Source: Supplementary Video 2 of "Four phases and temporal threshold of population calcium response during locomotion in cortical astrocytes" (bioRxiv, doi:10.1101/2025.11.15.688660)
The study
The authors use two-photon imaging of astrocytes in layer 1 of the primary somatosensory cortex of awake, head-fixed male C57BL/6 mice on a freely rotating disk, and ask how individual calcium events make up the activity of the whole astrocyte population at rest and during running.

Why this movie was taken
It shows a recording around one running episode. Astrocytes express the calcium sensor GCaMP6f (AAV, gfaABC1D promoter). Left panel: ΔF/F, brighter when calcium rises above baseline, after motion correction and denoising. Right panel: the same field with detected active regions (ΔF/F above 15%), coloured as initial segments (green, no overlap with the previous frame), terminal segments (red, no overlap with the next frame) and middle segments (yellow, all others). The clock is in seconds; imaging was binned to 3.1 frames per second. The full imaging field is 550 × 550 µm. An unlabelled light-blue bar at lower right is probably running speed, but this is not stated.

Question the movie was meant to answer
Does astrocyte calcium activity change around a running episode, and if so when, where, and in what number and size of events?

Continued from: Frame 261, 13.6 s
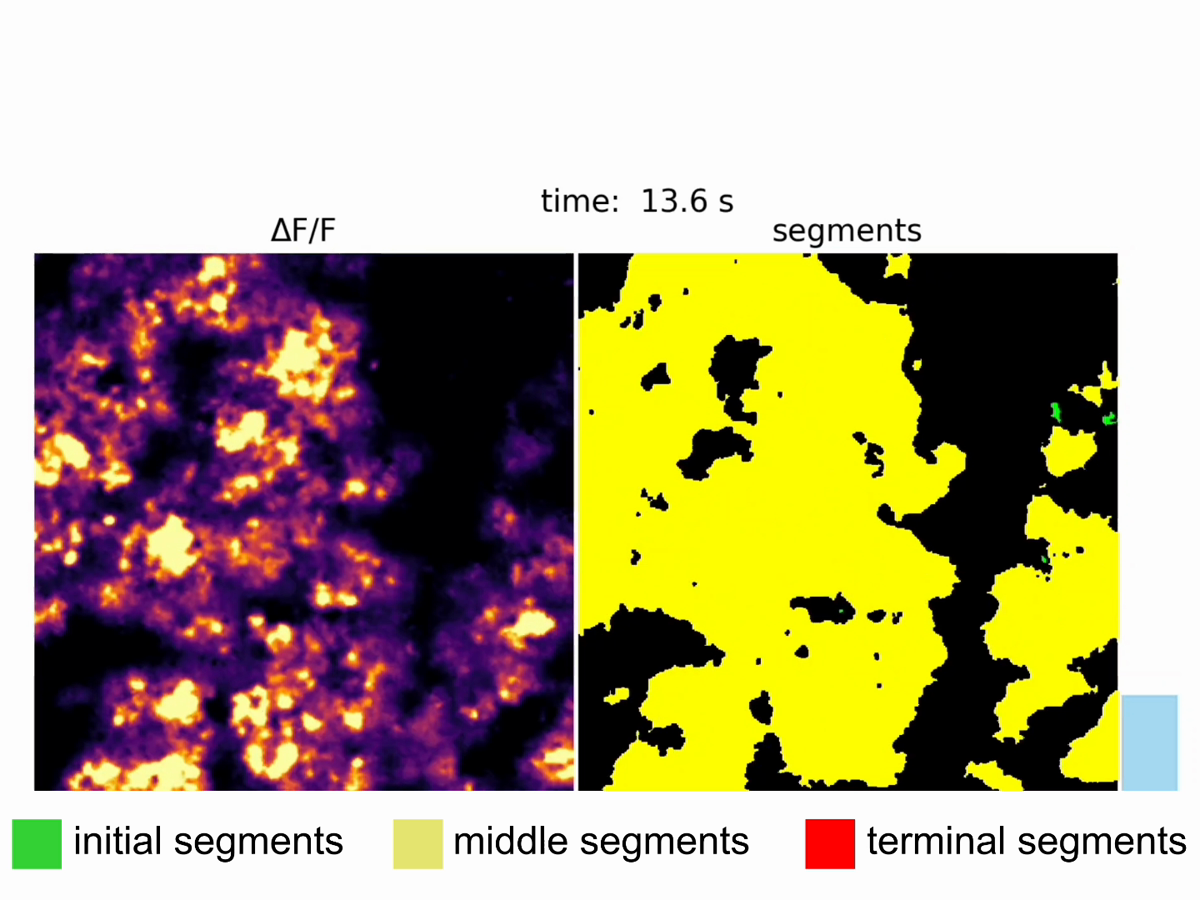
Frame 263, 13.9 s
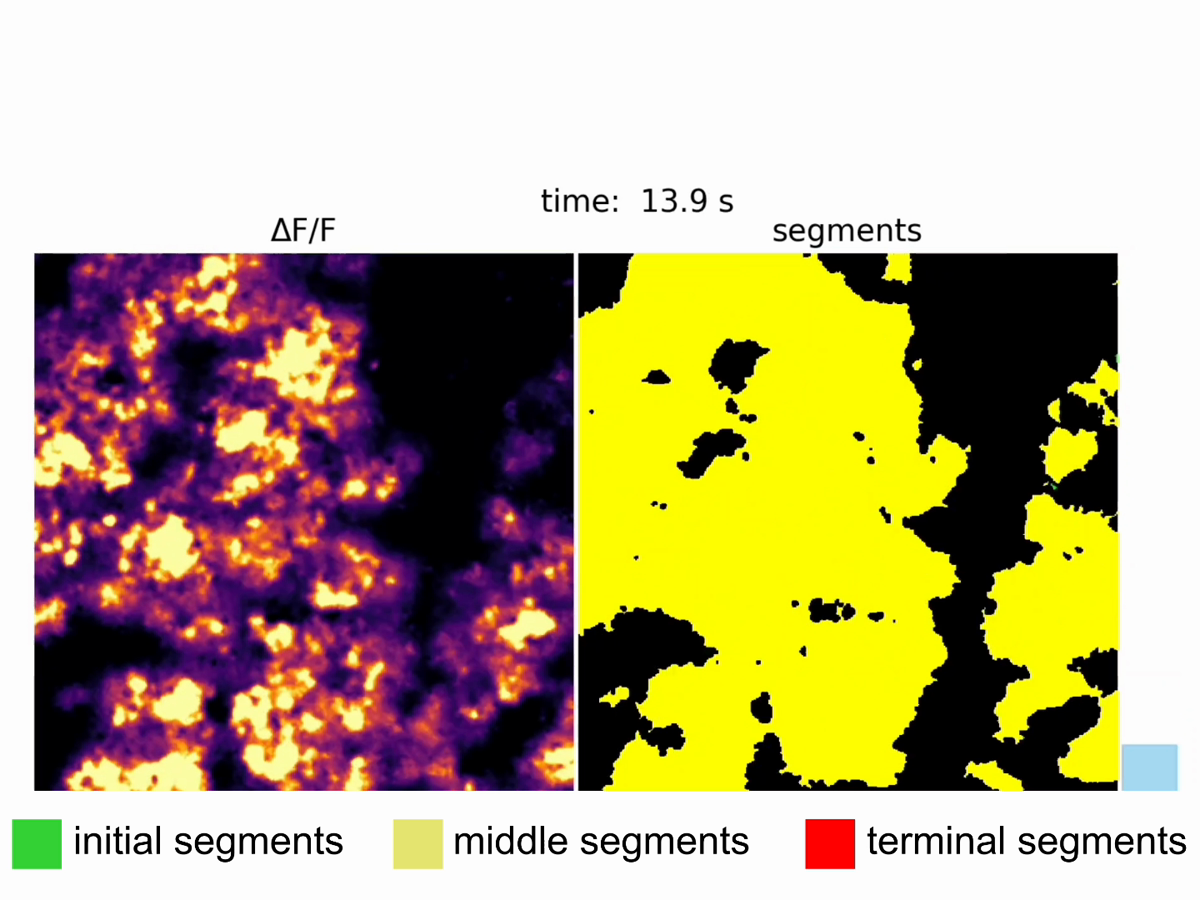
The astrocyte population is close to its full extent: recruitment has nearly stopped, while calcium still rises inside tissue that is already active. In 0.3 s active area grows only from about 62 to 65% of the field, yet the mean displayed rise in ΔF/F climbs by about a fifth. Only one or two tiny starts and no clear endings are visible. In the main network, the small gaps shrink and both parts of the divided hollow lose a quarter to a third of their area, while the outer border barely changes. The late responders are thus mostly used up, and the remaining silent places probably lack expression, sensitivity or astrocytic processes.

The brightest zones widen by about half, notably in the upper network. Their centres are at the display limit, so this shows calcium climbing around them, probably through continued store release, without telling whether the centres have peaked.

On the far side, both starts near the roughly 50 µm patch persist, one enlarging and one joining the edge cluster, and the lower corner links along the field edge. The silent strip holds. The bar falls by about half, so if it shows speed, calcium keeps rising as running slows, as a lagged response would.

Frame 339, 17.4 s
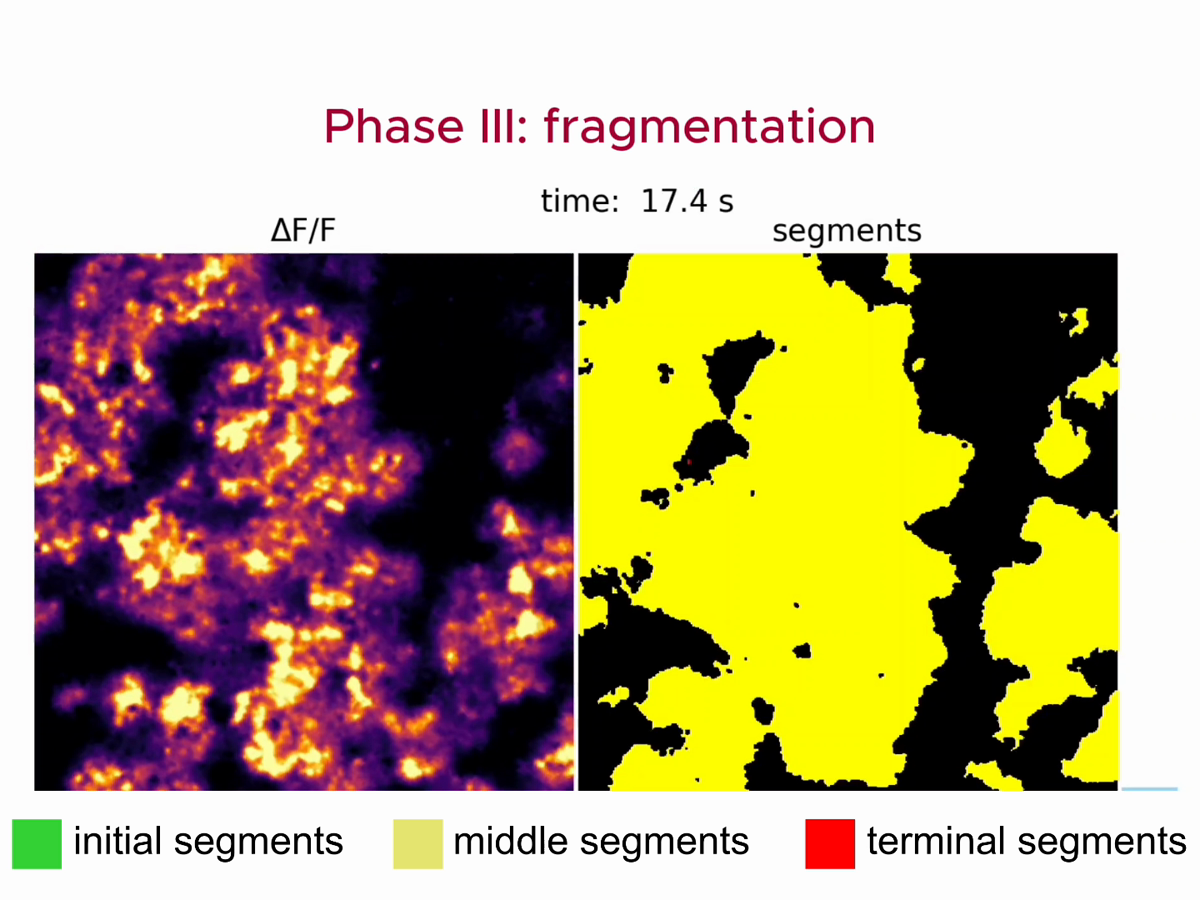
The astrocyte response has passed its peak, and calcium is now falling faster than the active area shrinks. Calcium kept climbing until about 15.2 s, when active tissue covered over two-thirds of the field, although the label marked locomotion as ending from 14.2 s and the bar was near zero by 15.2 s. The peak was nearly simultaneous across the field. This lag fits Gq-IP3 signalling outlasting its trigger. The loop's interior reached the same display level as its rim by 14.5 s and has fallen with it, which favours a late-recruited core over a vessel lumen. By 17.4 s displayed ΔF/F is down by over a third while area has lost under a tenth. The broad cores have broken into small bright spots in place, without a receding front, probably as IP3 falls, IP3 receptors inactivate and SERCA and membrane pumps clear calcium.

Most tissue remains above 15%, so the authors' fragmentation label marks only its beginning. Gaps reopen around the upper hollows and above the lower one; around the upper hollows, late, weakly elevated processes are dropping out first. One tiny ending is visible.

Far-side astrocytes crossed threshold about 0.6 s later than the main network but peaked with it, and both have now dimmed to about two-thirds of their displayed maximum, so late recruitment brings no later decay so far.

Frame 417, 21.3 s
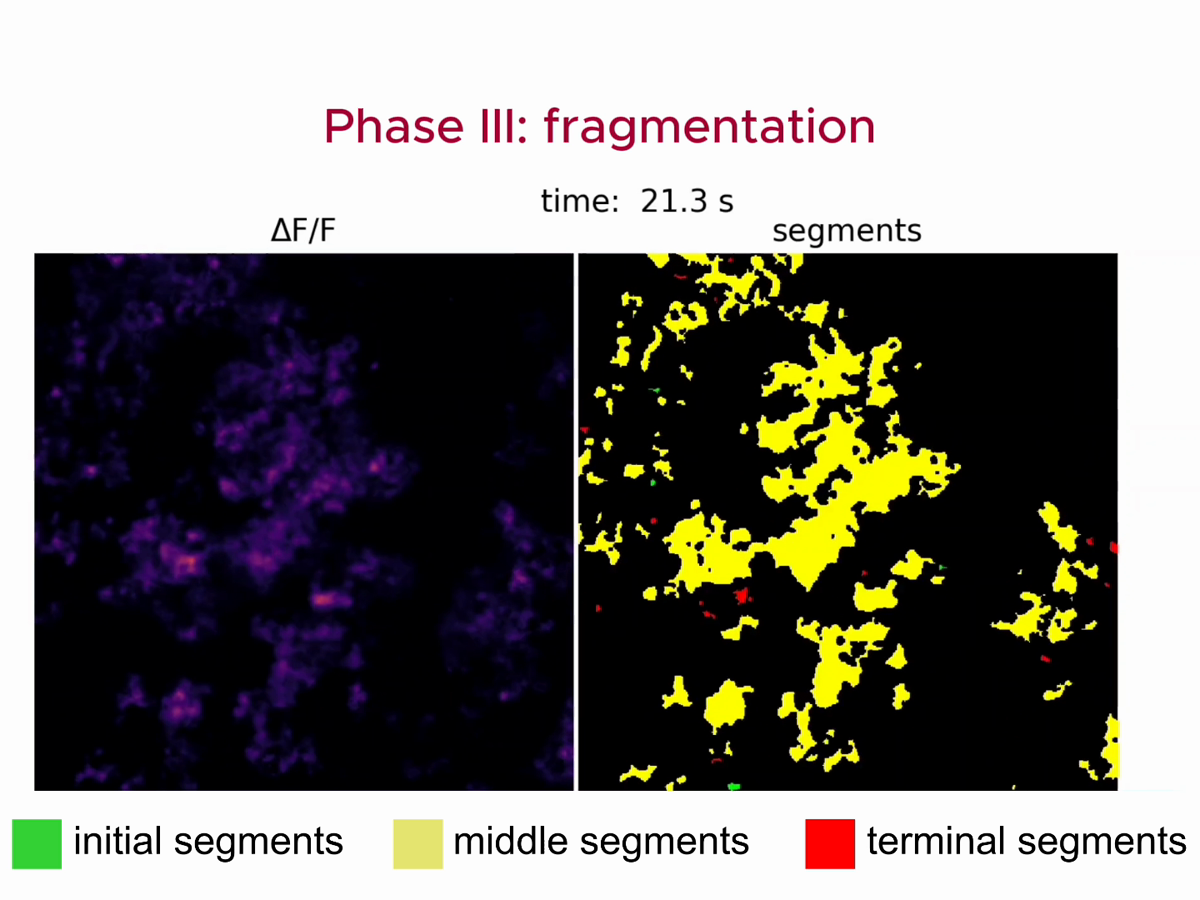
The astrocytes are returning toward baseline, and the population event is breaking into local pieces. Calcium continues to dim nearly everywhere, but area lags because much tissue stays above 15%; it collapses mainly after 20.0 s, from over half the field at 17.4 s to about a sixth now. No front retreats across the field. Gaps widen, weak joints such as those between the lower areas part early, and the upper corner becomes perforated before splitting into small islands. This fits distributed clearance by SERCA and plasma-membrane pumps as IP3-driven release wanes, with each compartment crossing threshold in its own time.

About ninety regions remain, the largest a branched piece over 300 µm long. Tissue that rose highest, and tissue that crossed threshold early, tends to last longest, probably because it started its decline from a higher level. The link is not strict: the earliest broad event, a hot core through the peak, has already dropped below threshold. About fifteen tiny endings now outnumber a few starts, which may be threshold flicker, and the bar stays near zero.

Most far-side tissue drops out too, including the roughly 50 µm patch. It lost half its area by about 20.0 s, slightly before the main network at 20.6 s, so late recruitment did not mean later decay.

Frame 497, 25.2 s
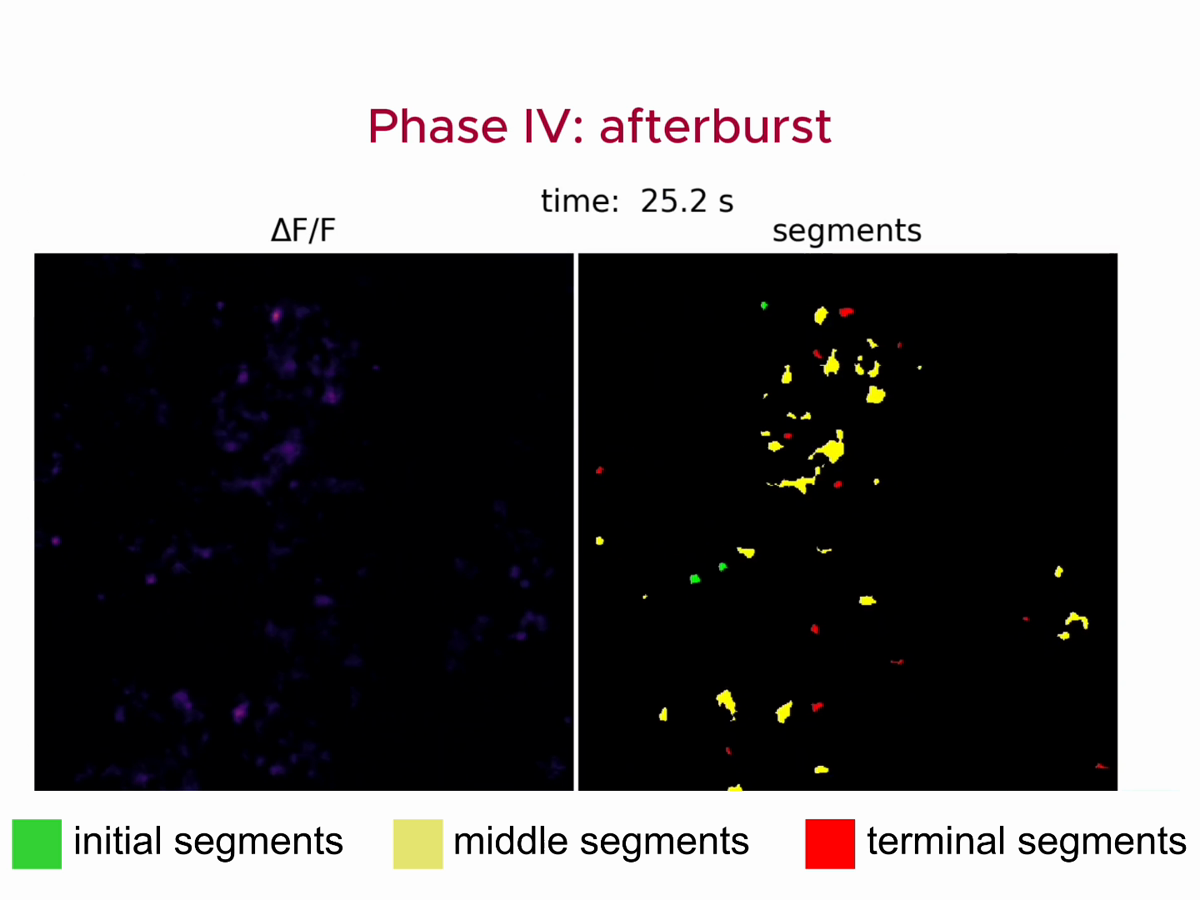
The astrocytes are leaving the population event, and calcium activity is down to scattered, local remnants. The fall is fastest early: the largest fragment splits by 22.0 s, and most active area is gone by 22.6 s, with a slower tail afterwards that the authors label an afterburst. About one and a half percent of the field now remains active, as roughly thirty continuing pieces with a dozen endings and three starts. That is still more sites than at rest, so recovery is incomplete. Many survivors lie within the former network, probably residual release that pumps have not yet cleared.

The decline is interrupted once. Between 23.9 and 24.6 s, upper sites, the lower branched patch and the far side all regain area together, and the corner site, which had fallen silent, starts afresh and grows to over 20 µm. By 25.2 s most of this has shrunk or ended, including the lower patch. The rebound follows a short bar rise at 22.3-23.3 s by under two seconds, a lag like that after the main run, so a weak coordinated response to movement is likely, though chance clustering of local events is not excluded. It raised active area only from 2.6 to 3.0% of the field; a full second event may have failed because the movement was brief or IP3 receptors and stores were still recovering.

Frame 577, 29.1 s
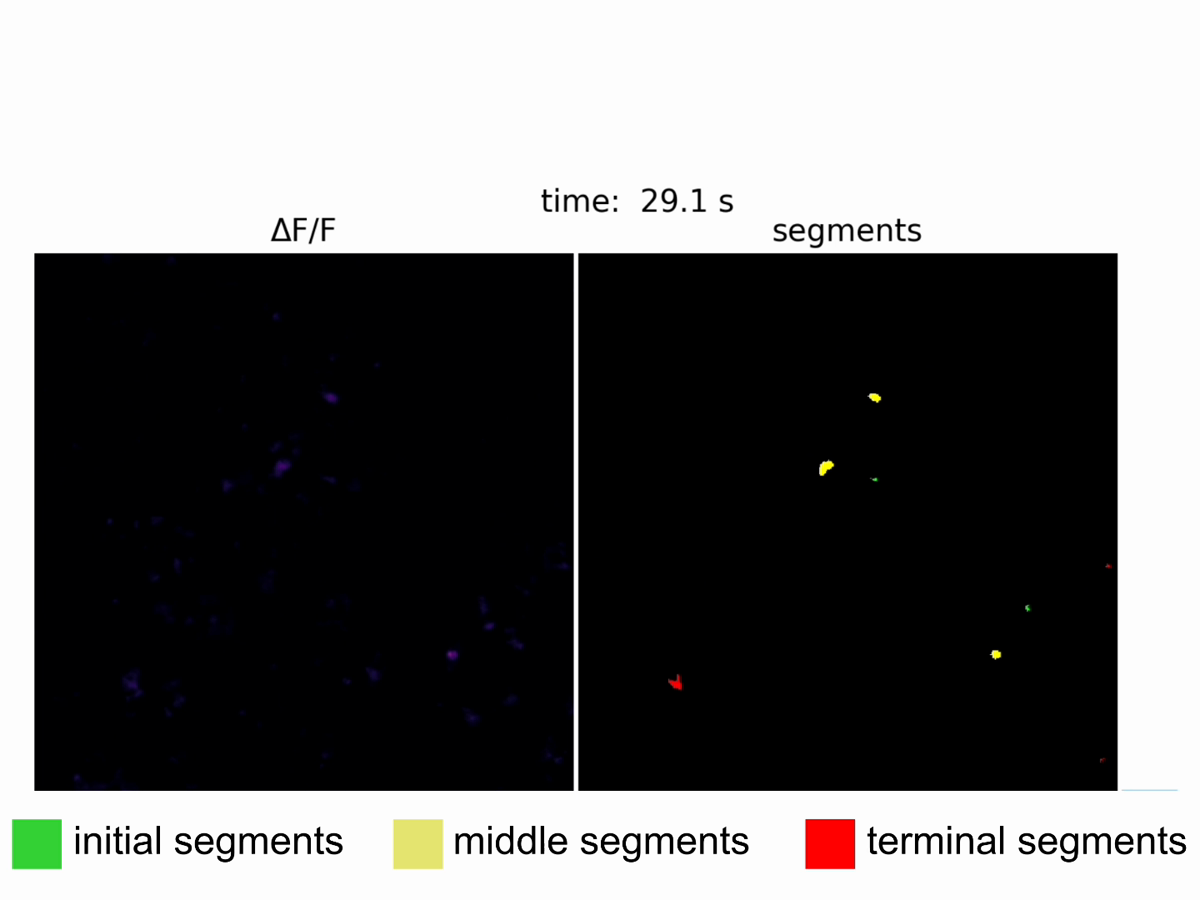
The astrocytes have returned to resting-like activity, with about seven small regions active, close to the ten or eleven before running, and the bar near zero.

Most leftover events end by 27.1 s, the last moment the authors label as afterburst, and by 27.8 s only two clear continuing sites remain, both in the former upper network. One, about 12 µm wide, holds its position; the other nearly drops out at 27.1 s, then regrows. A lower patch likewise shrinks, enlarges at 26.5 s and ends at 27.1 s. I therefore leaned too far on uncleared calcium at 25.2 s: pumps alone cannot make sites regrow, so some compartments probably still release or admit calcium in pulses as the shared drive fades.

New local events then appear: the corner site that fired before running starts a patch at 28.1 s that ends by 29.1 s, while a far-side spot becomes active separately. This asynchronous turnover suggests that some local calcium sources work again, but does not show whether the population could mount another full response.

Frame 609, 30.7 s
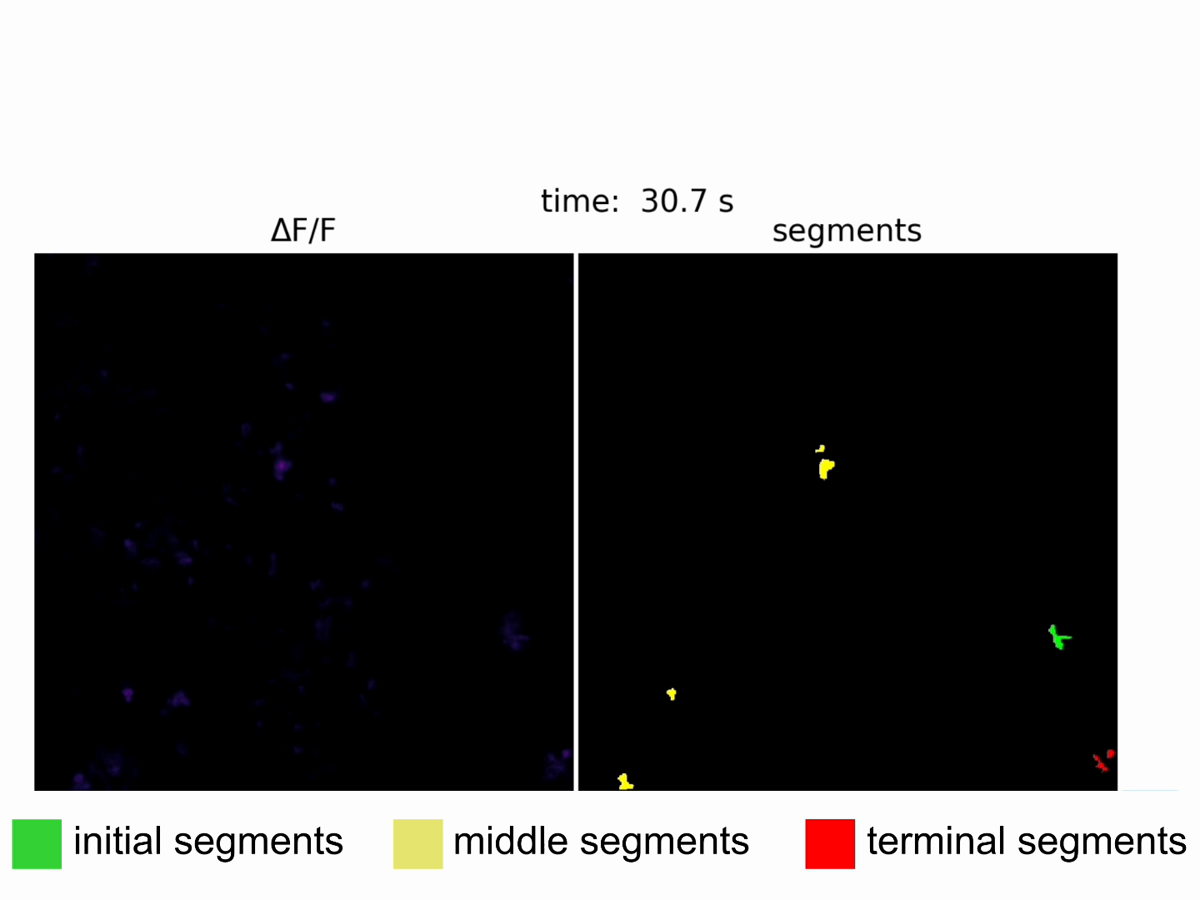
The astrocytes remain in resting-like turnover, with roughly six to nine regions active at a time and little coordination between them. One of the two leftover upper sites ends at 29.7 s; the other persists and is joined by a small neighbouring piece. A spot that started near it at 29.1 s grows, shrinks and ends by 30.4 s, and a far-side spot ends by 30.1 s. Such local events of about a second fit brief calcium release or entry followed by pumping.

The corner site reactivates at 29.7 s, only 0.6 s after ending, widens from about 10 to 30 µm by 30.4 s, then ends in pieces at 30.7 s. It probably hovers near threshold, with true rises on top. A branched event about 25 µm long then starts some 100 µm away.

The bar rises briefly at 29.7 s and is near zero again by 30.7 s. No population response has followed, but given the earlier lag it is too soon to exclude one.

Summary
Astrocytes in layer 1 switch between independent local calcium events and a shared population response. At rest (1.0-4.8 s), about ten small regions were active, none wider than about 30 µm, probably parts of processes. A brief movement began at 4.8 s and sustained running around 6.8 s, by the bar, which tracks running in the authors' filmed recording. Events broadened by 8.7 s, then multiplied to about thirty at 10.0 s, seventy at 10.7 s and eighty at 11.0-11.3 s. Scattered sites rose together, grew and fused into a large network by 12.0-13.9 s, with far-side tissue joining late. Calcium peaked at about 15.2 s almost everywhere at once, a second after locomotion was labelled as ending. It then fell without a retreating front: the network broke up mainly after 20.0 s, rebounded slightly near 24.6 s, and resting-like turnover had returned by 29.1 s. A diffuse arousal signal, probably noradrenaline acting through Gq-IP3, with local store release amplifying it, would fit this course; astrocytic α1 receptors are needed for running-evoked calcium in other work (PMC7710743). Pumps would then clear calcium compartment by compartment. The movie measures neither the transmitter nor the calcium source.

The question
Partly, though clearly for this one episode: astrocyte activity changes strongly, rising about 1-3 s after sustained running begins and outlasting it. Event number rises first (10.0-11.3 s), then falls as regions fuse and area expands to over two-thirds of the field (12.0-15.5 s). During decay, about ninety fragments appear (21.3 s), then end. Initiation is scattered, with almost no directional trend in onset times; hot cores hold their positions, far-side tissue lags and a strip stays silent. The frames at 1.0, 11.0, 13.9 and 30.7 s show the contrast. One field and one episode cannot establish reproducibility or cause, and event counts and sizes depend on the 15% threshold, so fusion does not prove cell-to-cell spread.

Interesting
First, calcium is strongest in fixed cores, and these overlap the sites used at rest. An edge core bright at 11.0 s remains a core at 12.9 and 13.9 s. Thirty places that fired before the response sit at about the 90th percentile of brightness within the network at 13.9 s, where random placement gives about the 50th. Astrocytes may have preferred release sites used in both modes, though local differences in the sensor or its baseline could contribute. Mapping cores over many runs, with soma and vessel labels and IP3R2 deletion, would test it.

Second, far-side astrocytes respond about 0.6 s later, across a silent strip about 30 µm wide at its narrowest, yet peak with the rest and decay no later. This could reflect graded noradrenaline, sensitivity or sensor expression; the lag is clear, its cause uncertain. Imaging a noradrenaline sensor alongside calcium, then checking GCaMP6f and vessel labels, would separate these.

Third, brief bar rises at 4.8 and 22.6 s brought no full response, and the second was followed within two seconds only by a small rebound across several regions. Running may need a minimum duration, and the later movement may have met refractory stores. In the authors' filmed recording, a second, faster bout during still-raised calcium also added no clear rise. Other work finds a weak astrocyte response to a second run within 30 s (PMC10278990). Controlled bouts of different length and spacing would test it here.

